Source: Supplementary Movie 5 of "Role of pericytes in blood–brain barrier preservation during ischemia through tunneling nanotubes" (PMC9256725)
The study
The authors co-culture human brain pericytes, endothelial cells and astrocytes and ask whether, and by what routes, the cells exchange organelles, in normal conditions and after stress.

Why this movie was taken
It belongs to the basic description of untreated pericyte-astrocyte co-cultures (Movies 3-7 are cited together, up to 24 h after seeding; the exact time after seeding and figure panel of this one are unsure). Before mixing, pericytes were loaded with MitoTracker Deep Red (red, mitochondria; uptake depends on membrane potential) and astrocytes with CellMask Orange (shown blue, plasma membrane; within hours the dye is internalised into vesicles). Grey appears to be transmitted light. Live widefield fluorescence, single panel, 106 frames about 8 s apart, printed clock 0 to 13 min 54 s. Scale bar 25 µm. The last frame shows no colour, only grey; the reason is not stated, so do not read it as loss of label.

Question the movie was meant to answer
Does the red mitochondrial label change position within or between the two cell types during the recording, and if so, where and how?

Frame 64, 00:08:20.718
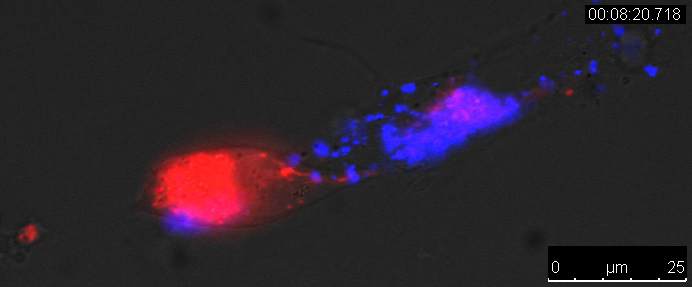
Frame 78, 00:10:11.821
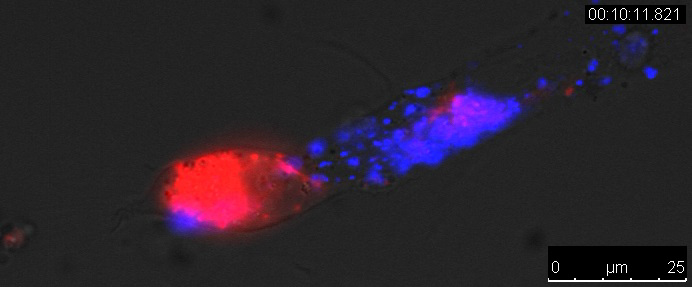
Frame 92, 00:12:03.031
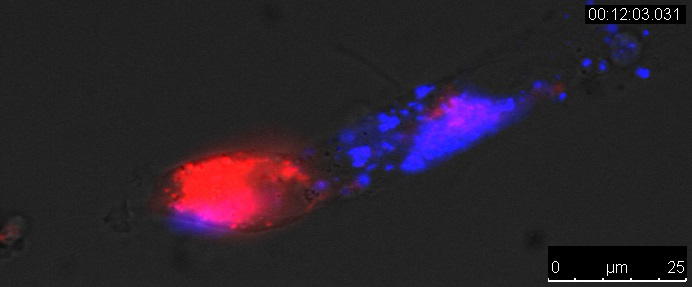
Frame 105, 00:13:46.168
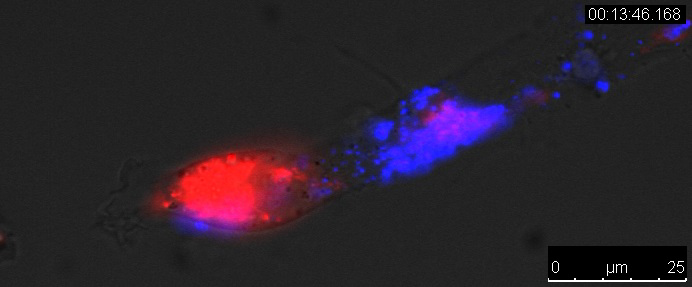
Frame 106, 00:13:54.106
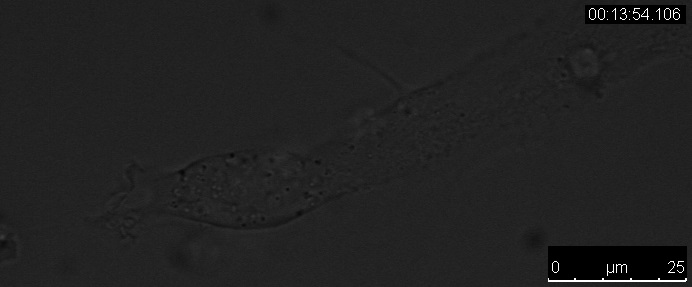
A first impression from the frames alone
Front withdrawal and rear ruffling follow each other like delayed contact inhibition of locomotion. Seen: the outer strand breaks up at about 9:08, its brightest piece runs back to the pericyte by 10:04, the forward haul stops near 9:32 and ruffled membrane opens at the opposite pole from about 9:32. A second ruffle follows by 11:55, and mitochondria enter the tapered rear from 12:19. Known: in contact inhibition of locomotion, the protrusion at a contact collapses and a new one forms away from it. Inference: the pericyte may reverse polarity after pressing against the astrocyte, so mitochondrial retrieval would be part of repolarisation rather than failed delivery. The cells were already adjoining at 0:00, so this is not a first-contact response, and simple tension release could also explain it.

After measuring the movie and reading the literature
A pericyte's front withdraws as its rear ruffles
In one recorded cell, a pericyte that had pulled in its tail against an astrocyte drew back its thin front extension while pushing out a ruffled one at its other end, but its body did not turn back.

First, what is missing: this is one event in one cell. There is no solitary pericyte as control, no second usable pair, and the movie ends before any migration away. Five other movies were opened; none repeats the event and none could test it fairly. The cause is therefore untested.

What is seen is real. The pericyte releases its tail, leaves a red fragment, shortens, and is carried some 25 µm towards the astrocyte, at 5-6 µm/min around 4:40-6:40. Dust stays put. The advance fades from about 7:25, creeps 1.6 µm further after 9:16 and stops.

Then both poles change. Transmitted light, independent of the dye, shows a thin ruffled front process along the astrocyte's lower edge until about 9:08; it then shortens by roughly 10 µm, with small ruffles persisting at its shorter tip. Red label in it breaks up: one bright piece is back at the body by 10:04, and a fainter one returns at 2.4 µm/min. At the opposite pole the tapered tail with its trailing fibre opens into a small fan by 9:16-9:32 and clear ruffles by 9:48-10:12, growing about 5.6 µm. A second ruffle follows, and label bulges into the rear taper, most clearly at 12:35-13:14.

The claimed order is not supported. Fits put rear growth at frame 64.5 (62-68.5) and front withdrawal at frame 69 (67-77), but the raw rear trace is flat to frame 69; both begin within about a minute of each other, around 9:00-9:30.

Contact inhibition of locomotion has four steps: contact, loss of protrusion there, new protrusion away, and migration away. The middle two are resembled, at the pace known for osteoblasts meeting osteoclasts, the nearest case I opened. Against it: contact was present at time zero, the front ruffled while in contact, slowing came before both events, the body never moved away, and the front-first order of a timed heterotypic system is not seen. I prefer an ordinary contraction and re-spreading cycle (about 60%, inference) over contact-triggered repolarisation (25%).

The paper presents these movies as nanotube transfer (Fig. 1A); I found no mention of this behaviour in the text, Fig. 1 or the supplement. What is new is only the cell pair. In this one cell, label returning along a strand coincided with withdrawal of the process, so its return need not mean failed delivery.

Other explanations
1. Contact-triggered heterotypic repolarisation, delayed contact inhibition of locomotion (about 25%). FOR: withdrawal on the contact side, new protrusion at the opposite pole, within about a minute; label later enters the rear taper. AGAINST: contact predates the movie, no defined collision, front ruffled during contact, no evidence of front-first order, body does not move away. 0 of 5 other movies repeat it.
2. Spontaneous polarity oscillation independent of the astrocyte (about 12%). FOR: needs no trigger. AGAINST: nothing specific; untestable, as no solitary pericyte with usable transmitted light was found.
3. Drift, focus or bleaching artefact (under 3%). AGAINST: stable dust, constant background texture, and membrane seen independently of red.
4. Ownership caveat, independent of 1-3: the withdrawing front edge could be astrocyte membrane (about 10%). The red strand follows it, but neither membrane is labelled at its edge.

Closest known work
Nearest, opened: PMC5482063, osteoblast-osteoclast heterotypic contact inhibition: protrusions collapse about 6 min after contact and distal ones form about a minute later; optoPlexin gives a 75 s delay. Same: local retraction with distal protrusion on this time scale. Differs: defined contacts, direction reversal, many cells, molecular cause.
Opened: PMC6589087, fibrosarcoma repelled by epithelial cells; controls retract first, EphB2 or ERK knockdown cells often protrude first. Our order is unresolved and does not show the control sequence.
Opened: PMC2927909, the four-step definition; steps two and three are resembled, step four is missing.
Abstract only: PMC10881163 (abrupt tail retraction in fibroblasts), PMC7380942 (RhoA/Rac front-rear oscillations), PMC9870082 (mitochondria at fibroblast leading edges).
Left as new: only the cell pair, brain pericyte with astrocyte, and label moving with the change, in one cell. Checks returned no paper on this pair.

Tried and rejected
Tests the claim needs and that could not be run: solitary pericytes as controls; other pairs aligned to front withdrawal; a recording long enough to see migration away; actin, myosin or tension readout. Sensitivity of the fitted onsets to threshold was not run, with the call budget nearly spent.
Against the reading or failed: no front-first order; no reversal; front ruffles persist at the shortened front; slowing precedes both events; 0 of 5 movies repeat. Rear-tip and strand-continuity tracking in a check failed (tip jumped to x=69) and was replaced by a check. The front-edge trace in a check saturated at the window limit and is discarded, so the membrane front is by eye only. The red-tip trace is noisy at frames 53-75 through blue masking. The rear fit (64.5) precedes the visible departure of the raw trace (about 70). Rear texture before frame 57 is contaminated by the passing body. The dust script in a check crashed and was redone. My earlier wording that the front ruffled for more than 8 min was too strong: contact lasted that long, clear ruffles were checked at frames 50-70.

